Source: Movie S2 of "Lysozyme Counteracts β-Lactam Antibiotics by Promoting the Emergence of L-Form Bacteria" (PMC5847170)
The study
The authors grow bacteria in osmoprotective (isotonic, sucrose-containing) medium and test how antibiotics that act on different steps of cell wall synthesis affect walled cells and their possible switch to the L-form, a state in which bacteria live without a cell wall.

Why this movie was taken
It is the penicillin G condition, to compare with the same strain filmed without the drug. The cells are Bacillus subtilis strain LR2 (Pxyl-murE ispA-), which start as walled rods. murE, needed to make the wall precursor lipid II, is expressed only with xylose; xylose was removed about 2 h before imaging and is absent here. The ispA mutation limits oxidative damage in wall-less cells. Penicillin G blocks the enzymes that assemble the wall. Single panel, phase contrast, no fluorescent marker; NB/MSM medium with 0.2% agar, 30 °C. One frame every 5 min; the clock at top right is in minutes (0 to 495). Scale bar 5 µm.

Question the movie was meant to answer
What happens over time to the shape, size and phase-contrast appearance of these rods when precursor synthesis is off and penicillin G is present?

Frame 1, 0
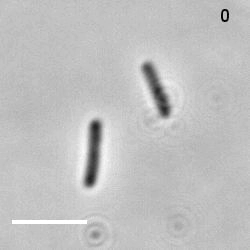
Two *Bacillus subtilis* cells are still walled, intact rods, although MurE expression has been off for about 2 h. A thick peptidoglycan sacculus normally gives this bacterium its shape. MurE adds diaminopimelate to the growing precursor in the cytoplasm, and the precursor becomes lipid II. Glycosyltransferases then polymerise lipid II outside the membrane, and penicillin-binding proteins cross-link the strands through their peptides. Autolysins cut old wall so that the cylinder can lengthen. Penicillin G acylates the cross-linking transpeptidases, so here both precursor supply and assembly are attacked. Sucrose lowers the osmotic difference across the membrane, so a cell that loses its wall need not burst, and the ispA mutation should limit oxidative damage if it does. The test is whether the rods can shed the wall and go on growing as L-forms, or whether they stall or lyse.

For now, both cells keep a near-constant width of roughly 0.7 to 0.8 µm, with lengths of about 4.5 and 3.8 µm, rounded poles, and no bulge or obvious septum. Their phase-dark bodies indicate dense cytoplasm held by a sealed membrane. The existing wall, perhaps with leftover MurE and precursor, probably still maintains the shape; one frame cannot tell whether they are growing.

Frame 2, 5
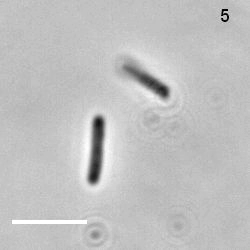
Both cells still have a load-bearing wall, and neither has begun to shed it. The lower rod keeps its even width and rounded poles, and its length stays near 4.6 µm. A *B. subtilis* rod doubling every hour or so would gain only about 0.3 µm in five minutes, so slow or arrested elongation is possible but not yet established. Penicillin can acylate transpeptidases within minutes in other work, but the existing sacculus keeps its shape until autolysins cut enough of it, which probably explains the lack of bulging.

The upper rod has pivoted by roughly 35°, and its far pole now looks faint and blurred. That pole has probably tilted out of the focal plane, which also shortens the cell's apparent length; it is not good evidence of lysis, since the other end remains straight and phase-dark. Passive movement in the soft 0.2% agar is the likely cause, although flagellar motion cannot be excluded.

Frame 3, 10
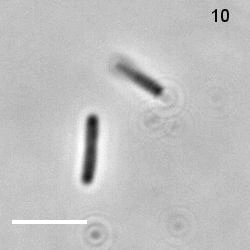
Neither cell has visibly changed its wall-bound form, so about 10 minutes of imaging in penicillin G has not produced a visible breach. The lower rod remains about 4.6 to 4.7 µm long and 0.8 µm wide, with smooth flanks and rounded poles. A cell doubling every hour would have gained roughly 0.55 µm since the start, but this one has gained only 0.1 to 0.2 µm, so elongation looks slow, though so small a gain cannot yet show whether it is arrested. Both cells are still evenly phase-dark, which argues against cytoplasm leaking out.

The two rods have shifted together by about 0.4 µm with almost no rotation, which fits drift of the agar or stage rather than swimming. The upper rod's blurred pole keeps the same appearance, supporting a stable tilt rather than progressive lysis. Probably the old sacculus still carries the load, with too little autolytic cutting so far to let the membrane bulge out.

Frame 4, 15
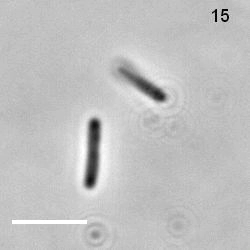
The two cells remain wall-bound rods, and neither visibly extrudes a membrane bulge or loses cytoplasm. The lower cell keeps a width of about 0.8 µm and is now roughly 4.7 to 4.8 µm long, against about 4.5 µm at the start. Doubling every hour would have added about 0.85 µm by now, so elongation is slow at best, and the small gain is near measurement error. This would fit sidewall synthesis starved of lipid II and blocked at cross-linking, although without the untreated cells the share due to penicillin cannot be separated.

The lower rod's slight bend and paler middle were already present at clock 10, so they are not evidence of a new septum or a weakening wall. The upper rod's tilt persists, and both cells shift together again, consistent with passive drift. Autolysins may be thinning the sacculus, but phase contrast would not show that before it gives way.

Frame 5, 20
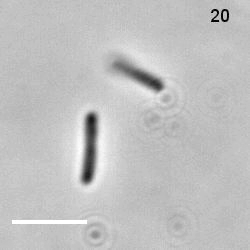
Both cells still hold their shape with the old sacculus, and no membrane escapes through it by 20 minutes. The small round spot now beside the upper rod's sharp pole could pass for an extruded bleb. However, its rings already surrounded that pole at clock 15, and it stayed put while the cell moved about 0.7 µm away, so it is probably a fixed speck.

The lower rod keeps its width and measures about 4.8 to 4.9 µm. The small gains now run in one direction and suggest slow elongation, perhaps using residual precursor or stretching a weakening wall, but they remain close to measurement error. Its paler, slightly narrowed zone near mid-cell is a little clearer. A division site laid down before the block is possible, but without a sharp cross-band a septum is not established.

Both rods drift together by about 0.4 µm, while the upper one also turns roughly 10°, so it is probably loosely held. Both remain phase-dark, with no sign of lysis.

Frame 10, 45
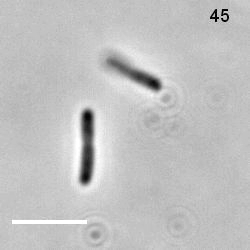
Both rods are elongating slowly inside their old walls, so surface growth is limited but has not stopped outright. The lower cell now measures about 5.1 µm, against 4.8 to 4.9 at clock 20 and 4.5 at the start, a gain that is now larger than measurement error. At that pace doubling would take roughly four hours. The upper cell also lengthens in projection, from about 3.7 to 4.1 µm since clock 20, although some of that could come from a change of tilt. Residual lipid II, incomplete penicillin inhibition or stretching of a partly cut sacculus could each supply the extra length. In the drug-free film of the same strain, a precursor-starved rod gains a similar 15 to 20% over its first 45 minutes, so the slow pace so far need not be penicillin's doing.

The lower cell's waist, slightly off mid-cell, has become narrower and paler since about clock 30, which makes a division site more likely than I allowed before. In *B. subtilis* a septum usually forms first and autolysins then split it. Here a septum started before the block may be splitting, or one may have stalled partway. A locally weakened wall is also possible, but that would more readily bulge than narrow. No sharp cross-band or separation is visible.

The tilted upper cell shows a fainter dip near its middle, which tilt could explain. Neither cell extrudes membrane or lyses.

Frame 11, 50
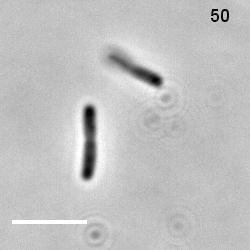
Neither cell visibly changes its wall-bound form in these five minutes, so the old sacculus still contains both at 50 minutes. The lower rod stays about 5.1 µm long. At the slow pace inferred earlier it would gain only about 0.07 µm, too little to resolve, so this interval cannot tell slow elongation from arrest.

Its off-centre waist keeps its position, depth and paleness. That persistence supports a real feature of the envelope, probably a division site, but the lack of progress over this interval fits a stalled septum at least as well as one being split. Penicillin-blocked cross-linking and scarce lipid II could both stall it, while autolysins may still be cutting there unseen.

The tilted upper cell looks the same, and both cells drift together by about 0.3 µm without turning. Their phase-dark cytoplasm still argues against leakage, and no membrane emerges.

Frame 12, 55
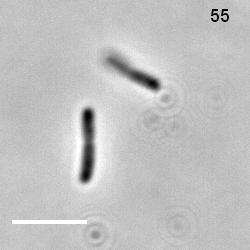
Neither cell visibly changes in these five minutes, so the old wall still contains both at 55 minutes and neither has begun to escape as an L-form. The lower rod stays about 5.1 µm long and keeps its width. Its length has now been flat for two intervals, but the slow pace inferred earlier would add only about 0.1 to 0.15 µm over ten minutes, so arrest is still not shown.

Its off-centre waist is no deeper and the two halves stay aligned, without a clear cross-band or gap. This again fits a division site that is stalled or progressing too slowly to see, as expected if lipid II is scarce and penicillin blocks cross-linking. Autolysins could still be thinning the wall invisibly.

The tilted upper cell keeps its faint mid-cell dip, and both cells drift together by about 0.2 µm. Both remain phase-dark, so their membranes are probably still sealed.

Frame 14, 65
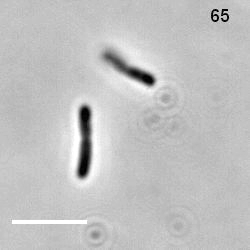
The lower rod seems to have almost stopped elongating inside its old wall. It still measures about 5.1 µm, as it did at clock 45, whereas its earlier pace would have added nearly 0.3 µm over those 20 minutes, more than the measurement error. Residual lipid II may be running out while penicillin keeps cross-linking blocked, although this movie cannot separate the two causes. Neither cell swells or bulges, so autolysins have not yet opened a visible breach in either sacculus.

The lower cell's waist keeps its position and its two halves stay joined, which supports a stalled or very slow division site. The upper cell's mid-cell dip is now clearer, with a slight angle between its halves, so tilt alone is a weaker explanation than before and this cell may also hold an unfinished division site. Both cells look darker with stronger haloes, but a small focus change probably sharpens the contrast, so this does not show denser cytoplasm or a deepening constriction. Neither cell shows signs of lysis.

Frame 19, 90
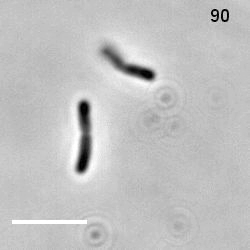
The lower rod has effectively stopped elongating. It is still about 5.0 to 5.1 µm long, as it was at clock 45, whereas its earlier pace would have added about 0.6 µm over those 45 minutes. The upper cell has also stayed near 4.1 µm in projection since then. Exhausted lipid II together with penicillin-blocked cross-linking would explain the arrest, but their shares cannot be separated from these two cells.

The upper cell is bending at its mid-cell dip: the angle between its halves has grown steadily from about 15° at clock 65 to nearly 30°. This bend suggests a flexible joint, such as a partly split septum or locally thinned wall. Autolysins may be cutting there without replacement, although movement of a tilted cell could exaggerate the angle. The lower rod also bends a few degrees more at its waist, and the zone around it looks paler. Its halves remain joined, however, so completed division is not shown.

Neither sacculus visibly releases membrane, and both cells stay largely phase-dark. Sustained arrest thus comes without swelling, lysis or L-form escape so far.

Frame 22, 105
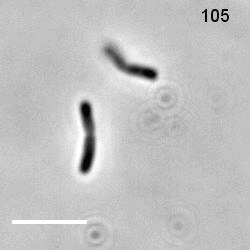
Both cells are bending further at their mid-cell joints while the rest of each wall stays rigid. Growth remains arrested: the lower rod is still about 5.0 µm long, measured along its bent axis. In the upper cell the angle between the halves widens from nearly 30° to about 35°, mostly in the last ten minutes. The lower rod's bend grows by about the same amount, some 5 to 7°, with one brief pause, so the two joints are giving way together rather than one cell being shifted on its own.

Because the flanks keep their width on either side, the flexibility seems local. An unfinished or completed septum that autolysins have started to split would make such a hinge, and so would a wall thinned there with too little new cross-linked peptidoglycan to reinforce it. Drag from the agar could then bend the joint, and the upper cell's tilt makes its true angle uncertain.

Neither joint has visibly parted or let membrane bulge out, and both cells remain largely phase-dark. Any wall cutting at these sites has therefore not yet produced visible lysis or L-form escape.

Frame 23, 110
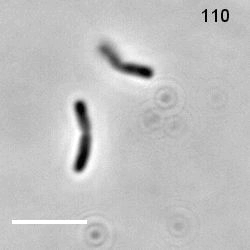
The lower cell is now folding at its mid-cell joint while its walls on either side stay stiff. Its bend sharpens from about 20° to 25° or slightly more, with the halves turning in opposite directions, so turning of the whole cell does not explain it. This is as much in five minutes as in the fifteen before, but one interval cannot show that the faster pace will continue. The joint is paler than the flanks and notched on its inner side, fitting a division site that is partly split or thinly walled, with little new cross-linked peptidoglycan to reinforce it. Autolysins could be cutting it, but the frames show only that it gives way. Drag from the agar or uneven wall cutting could supply the bending force.

The upper cell's angle rises by only a degree or two, so its earlier widening has slowed. The lower cell's length along its bent axis remains about 5.0 µm, supporting arrested growth. Both cells drift together by about 0.4 µm. Neither joint visibly parts or extrudes membrane, and both cells remain largely phase-dark.

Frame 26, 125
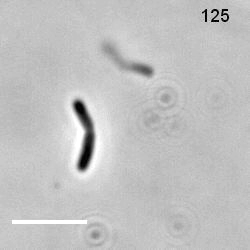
The upper cell has lysed: its membrane has failed and much of its dense cytoplasm has escaped, leaving a pale, bent rod-shaped ghost. It was still phase-dark at clock 120, and about 60% of its phase contrast is gone less than five minutes later. The lower cell stays sharp and dark, so a focus change is an unlikely cause. Both halves fade by a similar fraction within that interval, suggesting connected cytoplasm and an incomplete septum, although a breach at a shared septum could also have drained two compartments. The half nearer the focal plane still holds the denser residue.

The ghost keeps its rod shape, so much of the sacculus survives. Autolysins may have opened a local gap that blocked synthesis could not repair, or the membrane may have failed inside a largely uncut wall; no breach is visible. In other work, precursor-starved *B. subtilis* lacking the class A penicillin-binding proteins also turn phase-pale as cylinders, without bulging or giving L-forms (PMC10272550). The lack of a bulge here is not telling by itself, since a drug-free rod of this strain has not bulged by this clock either, but death in the wall means sucrose did not rescue this cell as an L-form.

The lower cell remains sealed and arrested at about 5.0 µm. Its mid-cell joint folds from just over 25° to nearly 40°, mostly after clock 120, consistent with a weak hinge. Uneven cutting or shifting agar could supply the bending force.

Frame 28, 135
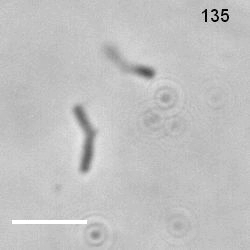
The lower cell has now lysed too, so neither rod visible here has become an L-form. It was still phase-dark at clock 130, and by 135 both halves are uniformly grey with little halo: the membrane failed and nearly 60% of the phase contrast was lost in under five minutes, while a good deal of material stays inside. As in the upper cell, both halves pale together, so they either shared cytoplasm or were breached at a common septum.

A small projection now sticks out on the outer side of the mid-cell bend, where none was visible at clock 130. It may be torn wall or escaping membrane and contents, and it makes the joint the likeliest place of rupture. Whether autolysins cut the wall there, or the bent joint tore as the membrane gave way, the frames do not show. The sacculus keeps its rod shape and roughly 40° bend, so most of the wall survives. The ghost looks slightly slimmer and shorter, consistent with lost turgor, though its lower contrast exaggerates this.

The upper ghost is still losing material from its paler half, and the dark residue in its other half is drawing together, from about 1.5 to 1.3 µm long in ten minutes. It shows no sign of resealing or regrowth.

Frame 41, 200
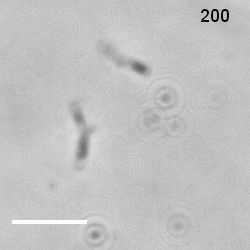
Both cells are now decaying as lysed ghosts, with the residual contents drawing back from the wall. In the lower ghost, contrast keeps falling until about clock 155, to roughly a quarter of its value before lysis, and the pole tips empty as it does so. This leaves faint wall sleeves roughly 0.5 µm long around a denser remnant in each half. A fast partial loss was thus followed by slower leakage over about 20 minutes, as if the opening first let out small, mobile contents and retained larger assemblies.

The remnants are probably collapsed nucleoid, ribosomes, aggregated protein and membrane. Shrunken but sealed protoplasts are possible, but the fading argues against that. The projection at the joint remains and stands out more as the ghost around it thins, still fitting a rupture there.

In the upper ghost, one half keeps a dark core that becomes more compact and separates from the paler joint, so that half was never fully emptied. Its bend has relaxed to about 20°, probably passively. Neither remnant rounds up, swells or grows: most of the wall outlasts the cell, and no L-form emerges.

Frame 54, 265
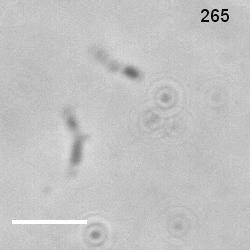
Both ghosts are now close to an inert end state: over these 65 minutes little more material is lost, and nothing resumes growth. In the lower ghost, the wall sleeves stay empty at the poles, the remnant in each half fades only slightly, and the bend holds at about 30–35°. The projection at the joint also persists, as expected for torn wall or trapped debris; a living membrane bleb would probably have grown, rounded up or detached.

In the upper ghost, the dark core stays compact at about 1.1 to 1.2 µm, while material in the paler half becomes patchier, leaving a small clump beside the joint. Residual protein and membrane are probably aggregating there. The core's lasting contrast, over two hours after lysis, could mean condensed cytoplasm or a compartment sealed by a septum, but without swelling or growth it is not behaving like a proliferating L-form.

Both ghosts and a nearby speck shift together by about 0.6 µm, so this movement is passive.

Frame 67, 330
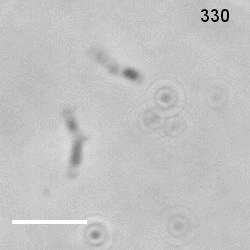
Both cells remain dead, wall-bound ghosts, with no regrowth more than three hours after lysis. Their sacculi keep their rod outlines and bends, so autolysis has not dissolved most of the peptidoglycan: either any wall cutting was local, or the membrane was killed without much cutting at all. In other work, wall synthesis by the class A penicillin-binding proteins appears to be needed to keep the autolysins LytE and CwlO active when precursor is short (PMC10272550), and penicillin blocks those enzymes, so autolysis may have been weak even before death. Autolysins may also have lost activity or access to their sites once the cells died, but the movie cannot show either.

The residual contents change only slightly. In the lower ghost, the half farther from the empty lower pole holds a slightly more compact remnant beside the joint, leaving a paler polar sleeve, which fits slow aggregation or degradation of leftover protein and nucleoid; part of the clearer outline may be focus. The projection at the joint persists without growing.

In the upper ghost, the core stays dark at about 1.1 µm. A sealed compartment is still possible, but it neither swells nor divides, so nothing here behaves like an L-form.

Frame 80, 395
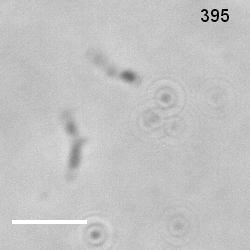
Both cells remain dead ghosts more than four hours after lysis, with no visible regrowth. Their sacculi still hold rod outlines, and the lower ghost keeps its bend of about 30°, so most of the peptidoglycan mesh apparently survives without a living cell to maintain it. The projection at the lower joint neither grows nor rounds up, again fitting torn wall or trapped debris better than an active membrane bleb.

The upper ghost's dark core stays about 1.1 µm long. It is probably condensed cytoplasm or aggregated protein, perhaps still enclosed by membrane, but it does not swell, divide or escape the wall as a proliferating L-form would. Its paler half and the lower remnants look slightly softer, but contrast wavers with focus between frames, so further leakage or degradation is not established. Both ghosts and the nearby speck drift together by about 0.2 to 0.3 µm, which is passive movement.

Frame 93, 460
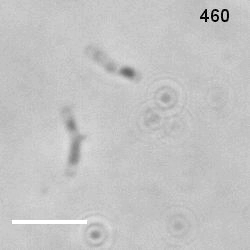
Both cells remain dead, wall-bound ghosts about five and a half hours after lysis, and nothing in either one resumes growth. The sharper outlines now show the emptied ends of the sacculi as pale sleeves of about the original rod width, so much of the peptidoglycan mesh still stands without turgor or synthesis to support it. Much of this clarity comes from focus, and it indicates that the slight softening noted at clock 395 was also focus rather than further leakage.

The remnants in the lower ghost keep their positions, its bend stays near 30°, and the projection at the joint is no larger. The upper ghost's dark core is still about 1.1 µm long and confined within its half of the wall. It may be condensed cytoplasm, possibly still enclosed by membrane, but persistence alone does not show viability. Without swelling, extrusion or division, there is still no sign of L-form growth. Both ghosts and the nearby speck shift together by about 0.3 µm, which is passive.

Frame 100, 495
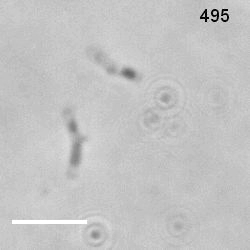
Both cells end the movie as dead, wall-bound ghosts, about six hours after lysis. Over these last 35 minutes the remnants, the lower ghost's bend and the projection at its joint all persist without growth. The upper ghost's dark core remains about 1.1 µm long inside its half of the wall, so even if membrane still encloses it, it shows no sign of proliferating. Slight blurring comes and goes with focus, and both ghosts drift by only 0.1 to 0.2 µm.

Overall, the rods elongated slowly, stopped, bent at mid-cell and lysed about ten minutes apart without rounding up or releasing growing protoplasts. L-form escape is thought to need a wall lesion wide enough for an intact cell to leave (PMC10272550). Here the membranes failed inside walls that then stood for hours. The projection suggests a rupture at the lower cell's joint, but whether autolysins made it is not visible, and the lasting sacculi fit too little wall cutting at least as well. In the drug-free film of the same strain, precursor-starved rods kept growing, bulged from about 170 minutes and released wall-less cells by about 235. The contrast supports penicillin G as what prevented escape here, but two cells are a small sample.

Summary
*B. subtilis* normally keeps its rod shape by adding cross-linked peptidoglycan while autolysins open old wall. Here precursor supply is off because MurE is not expressed, and penicillin G blocks cross-linking. To become an L-form, a cell must let intact membrane out through a breach and keep growing.

The lower rod lengthened slowly from about 4.5 to 5.1 µm by clock 45, then stopped; the tilted upper rod did much the same. Mid-cell waists, probably unfinished division sites, became flexible, and both cells bent there, the upper from about clock 65 and the lower mostly after 105. The upper cell lost about 60% of its contrast between clocks 120 and 125, and the lower nearly as much between 130 and 135. The lower cell then faded more slowly until about 155. This fits membrane failure and leakage of cytoplasm.

By clock 200 the residual contents had drawn back, leaving pale wall sleeves, and the ghosts changed little through 495. The breach itself was never seen. A local autolytic gap at the joint could explain the death, but the largely intact sacculi fit weak autolysis and death by membrane damage at least as well. In other work, escape during precursor shortage needs LytE or CwlO, whose activity seems to depend on continued synthesis by the class A penicillin-binding proteins (PMC10272550). Penicillin, by blocking those enzymes, could therefore leave the cell locked in its wall.

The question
The rods stay rods. Length rises by about 13% in the lower cell and then stops (clocks 0 to 45), width barely changes, and both cells bend at mid-cell (to about 35 to 40° before lysis). Dense, phase-dark cytoplasm turns pale at clocks 125 and 135, and rod-shaped ghosts with shrunken remnants remain (clocks 200 to 495). Neither cell rounds up, swells or releases a growing protoplast. The small projection that appears on the lower ghost at clock 135 does not develop into a growing cell.

In the drug-free film of the same strain, a rod grows at a similar slow pace for the first 45 minutes, but then doubles in length by about 105, bulges from about 170 and has released wall-less cells by about 235. So the early slowness need not be penicillin's effect; the lasting arrest and the death inside the wall are where the two films part. The treated cells died before the drug-free rod had bulged, so their lack of a bulge before lysis means little on its own.

The movie answers the descriptive question clearly for these two cells. With the control it supports an effect of penicillin, but the sample is tiny, and phase contrast cannot report wall cutting or viability.

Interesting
1. Both cells bent at mid-cell before losing contrast. Arrested septa may be flexible weak points. The bending is clear, but the septal cause is only moderately likely, and the drug-free rod also folds sharply at a joint, so bending is not special to penicillin. Membrane and fluorescent D-amino-acid labels, plus FtsZ depletion, would test it.

2. The sacculi kept their rod outlines for six hours after contrast was lost. Autolysis may therefore be too weak to release an L-form, with death coming through the membrane instead. Persistence is well supported, the mechanism is not. The study's film of *B. subtilis* with penicillin G plus lysozyme, in which rounded wall-less cells appear within about 45 minutes and multiply, favours wall cutting as the limit on escape. Propidium iodide and a membrane-potential dye would time the membrane failure; a fluorescent wall label or autolysin mutants (*lytE*, *cwlO*, *lytF*) would test how much cutting remains under the drug.

3. One half of the upper ghost kept a compact dark core while the other half paled. A completed septum may have sealed off one compartment, or nucleoid and protein may have condensed there. Both halves lost a similar fraction of contrast at lysis, which argues against a fully sealed compartment. The asymmetry is clear, its cause uncertain, and the pale half is also the tilted one. Cytoplasmic GFP with photobleaching, a membrane dye, and washing out the drug while restoring xylose would test continuity, enclosure and viability.

